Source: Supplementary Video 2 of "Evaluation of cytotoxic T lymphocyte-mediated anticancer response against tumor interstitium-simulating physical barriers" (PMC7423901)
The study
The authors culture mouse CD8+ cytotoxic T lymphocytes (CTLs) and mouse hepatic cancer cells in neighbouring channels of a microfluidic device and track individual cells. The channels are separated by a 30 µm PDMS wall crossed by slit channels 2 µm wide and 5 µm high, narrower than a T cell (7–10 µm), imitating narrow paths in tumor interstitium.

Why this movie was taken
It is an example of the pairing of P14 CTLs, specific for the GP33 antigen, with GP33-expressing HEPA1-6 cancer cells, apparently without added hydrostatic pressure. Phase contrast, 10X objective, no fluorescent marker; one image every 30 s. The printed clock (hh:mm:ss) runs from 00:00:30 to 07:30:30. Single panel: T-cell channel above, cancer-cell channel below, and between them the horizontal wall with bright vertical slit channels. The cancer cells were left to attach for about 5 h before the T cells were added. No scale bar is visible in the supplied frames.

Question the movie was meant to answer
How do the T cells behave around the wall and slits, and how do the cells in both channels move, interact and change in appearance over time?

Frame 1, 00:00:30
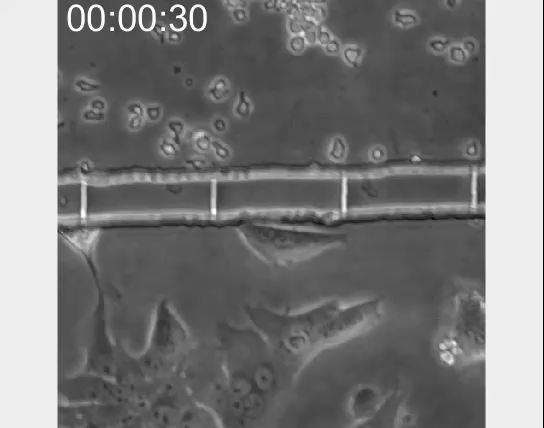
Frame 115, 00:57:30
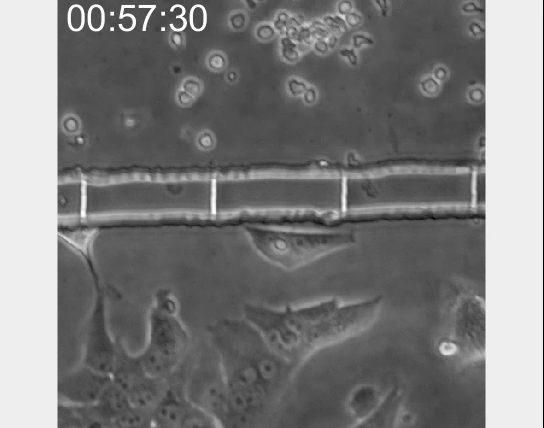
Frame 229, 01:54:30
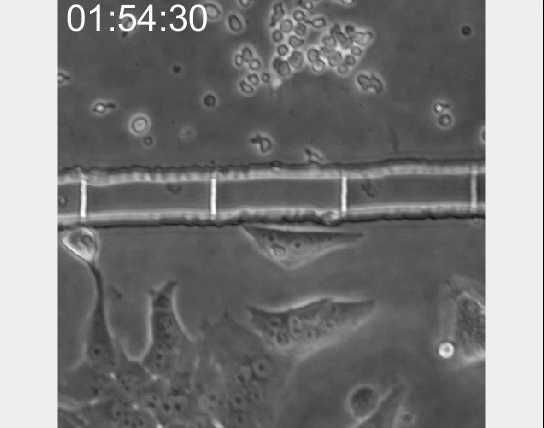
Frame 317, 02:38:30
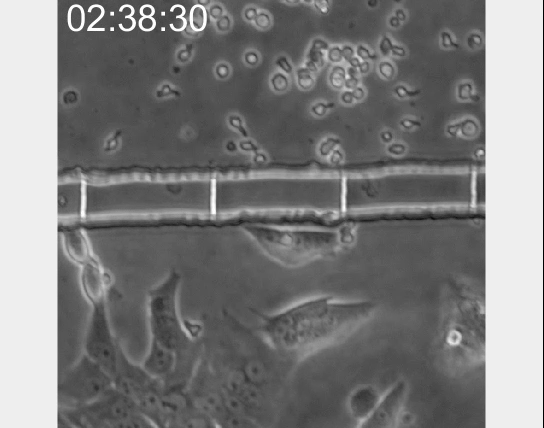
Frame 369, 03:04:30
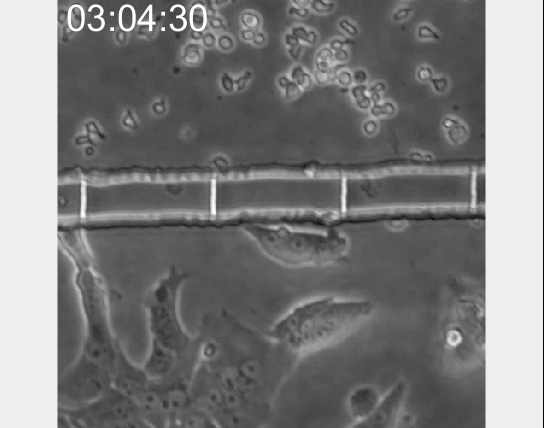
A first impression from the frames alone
The first CTL looks as if it passes into or under its host and re-emerges hours later. Seen: the first arrival becomes a bright-rimmed oval within the host outline by 00:26:30. It shifts from the host's end toward its middle and lower margin through 01:54:30, then reaches the wall-side edge by about 02:52. There it reads as a dark round bead from about 03:00. The host stays spread throughout. Known: lymphocytes can crawl under or over adherent cells, and cell-in-cell events occur in hepatic and tumour cells. Inference: a stay of about two and a half hours under or inside a living target, followed by exit, would be a CTL behaviour other than stable synapse and kill. It might also shield the host or delay killing. Phase contrast cannot give depth, and continuity of identity is likely but not certain.

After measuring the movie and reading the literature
A killer T cell's long ride across its target
One killer T cell stays inside the outline of a spread cancer-cell body for about two and a half hours, comes out intact at the opposite edge and stays docked there until the cancer cell collapses, but the film cannot show whether it was over, under or inside.

Depth is the test this claim needs, and it cannot be run: the film is single-plane phase contrast at NA 0.25. What follows rests on one T cell.

The first reader saw something real. A T cell leaves slit 2 about three minutes in: the slit is filled in frames 1-5 and clears at frame 7 as a cell appears at its mouth. By about 00:15 it lies wholly within the outline of the wall-hugging cancer-cell body. I followed it by eye in every kept frame from 15 to 365. It straddles the wall-side edge from about 02:45, and a bead sits there in every sampled frame until the host's left part collapses just after frame 705. Automatic trackers drifted, so no path length is claimed.

Was it over, under or inside? For its first 45 minutes or so its centre is brighter than 98.6% of 2,890 ring-like detections in the T-cell channel, which suits a raised, round cell. Afterwards its brightness is ordinary (67th-84th percentile), and the detector found the known cell in only 17 of 44 bright frames. Brightness is thus weak evidence. Against riding on top, the host's edge bulges around the T cell as it leaves. The "host" is probably two cells, since its left part rounds at about 05:55 and the right at about 06:42, so a cleft between them is possible. I put over-or-between at about 55%, under at 27%, enclosed at 15%.

In this movie 1 other T cell crosses another cancer cell in about 20 minutes. In 1 of 2 other movies, M1, the authors' arrowed killer is bright outside and dark inside a BNL outline, going in and out before the host dies. That fits "under" better than the case nominated here. M3 has no cancer cells.

The paper says T cells rove between and over cancer cells. It does not describe this cell in the text I read; Fig. S1 starts after the transit, and Figs 1-5 and 7 do not show it. It dates the first successful crossing at 2:06:00; one is complete here at about 00:03. Exit of internalised killer cells and long contacts are already known (PMC3824662; PMC8410835). What is new is one followed example.

Shielding or delayed killing is untested and not supported: about 5.6 hours to first collapse against 194 +/- 126 minutes, one host, several T cells. Z-stacks with two membrane dyes would decide the depth.

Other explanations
(1) Under the host, between cell and glass: about 27%. For: in and out at edges; the bulge at exit; M1's CTL turns dark inside the outline and bright outside, the classical look of a cell beneath, though a CTL flattened on top could also darken. Against: here the body is unusually bright for its first 45 min or so and never strongly dark until the edge.
(2) Enclosed in a host vacuole and released: about 15%. For: bright core with a ring; CD8 cell-in-cell events are described. Against: no stable gap round the body, free shape change, and Huh-7 and primary hepatocytes take in CD4 but mainly not CD8 cells.
(3) Two different cells, or a host nucleus: about 3%. Against: every kept frame checked; arrives from the slit.
(4) Shielding or delayed killing, a separate claim: not supported. First contact to first collapse about 5.6 h against 194 +/- 126 min per kill, about 1.1 SD, n = 1, several CTLs attached.

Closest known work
Nearest: PMC7423901 (source, opened). Same: CTLs roving between and over hepatic cancer cells. Left as new: only one followed example, its about 2.5 h stay within a host outline and later docking; its depth is unknown.
PMC8410835 (opened by keyword): CTL contacts last minutes to hours and several CTLs add damage before death. Nothing in the passages on a CTL passing into a host outline.
PMC7057271 (opened by keyword): hepatocytes and Huh-7 engulf live CD4, not CD8, cells, which stayed inside over 22 h; depth proven by confocal, no exit.
PMC7247839 (opened by keyword): review; suicidal emperipolesis degrades autoreactive CD8 cells. Here the CTL comes out intact.
PMC3824662 (opened by keyword): killer cells, CD8 included, enter MCF7 cells and mostly die; says some internalised cells are released intact, so exit itself is known.
PMC5810271 (opened by keyword): T cells crawl beneath endothelium.
PMC4011687 (opened by keyword): CTL attachment durations on keratinocytes; nothing found on depth.

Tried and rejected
Two automatic trackers: drifted or slipped, replaced by by-eye checks of every kept frame. Three brightness references: 4 detections, 38 dim-biased rings, then 2,890 detections, whose positive control found the known cell in only 17 of 44 bright frames; brightness is therefore weak evidence. The earlier hand-picked floor range (119-142) was too narrow: 17.6% of the wider set reach 155 or more. Host nucleus: rejected, the body arrives from the slit. Entry from outside the field: rejected. Searches for an opened report of CTLs crawling under tumour targets: none found.

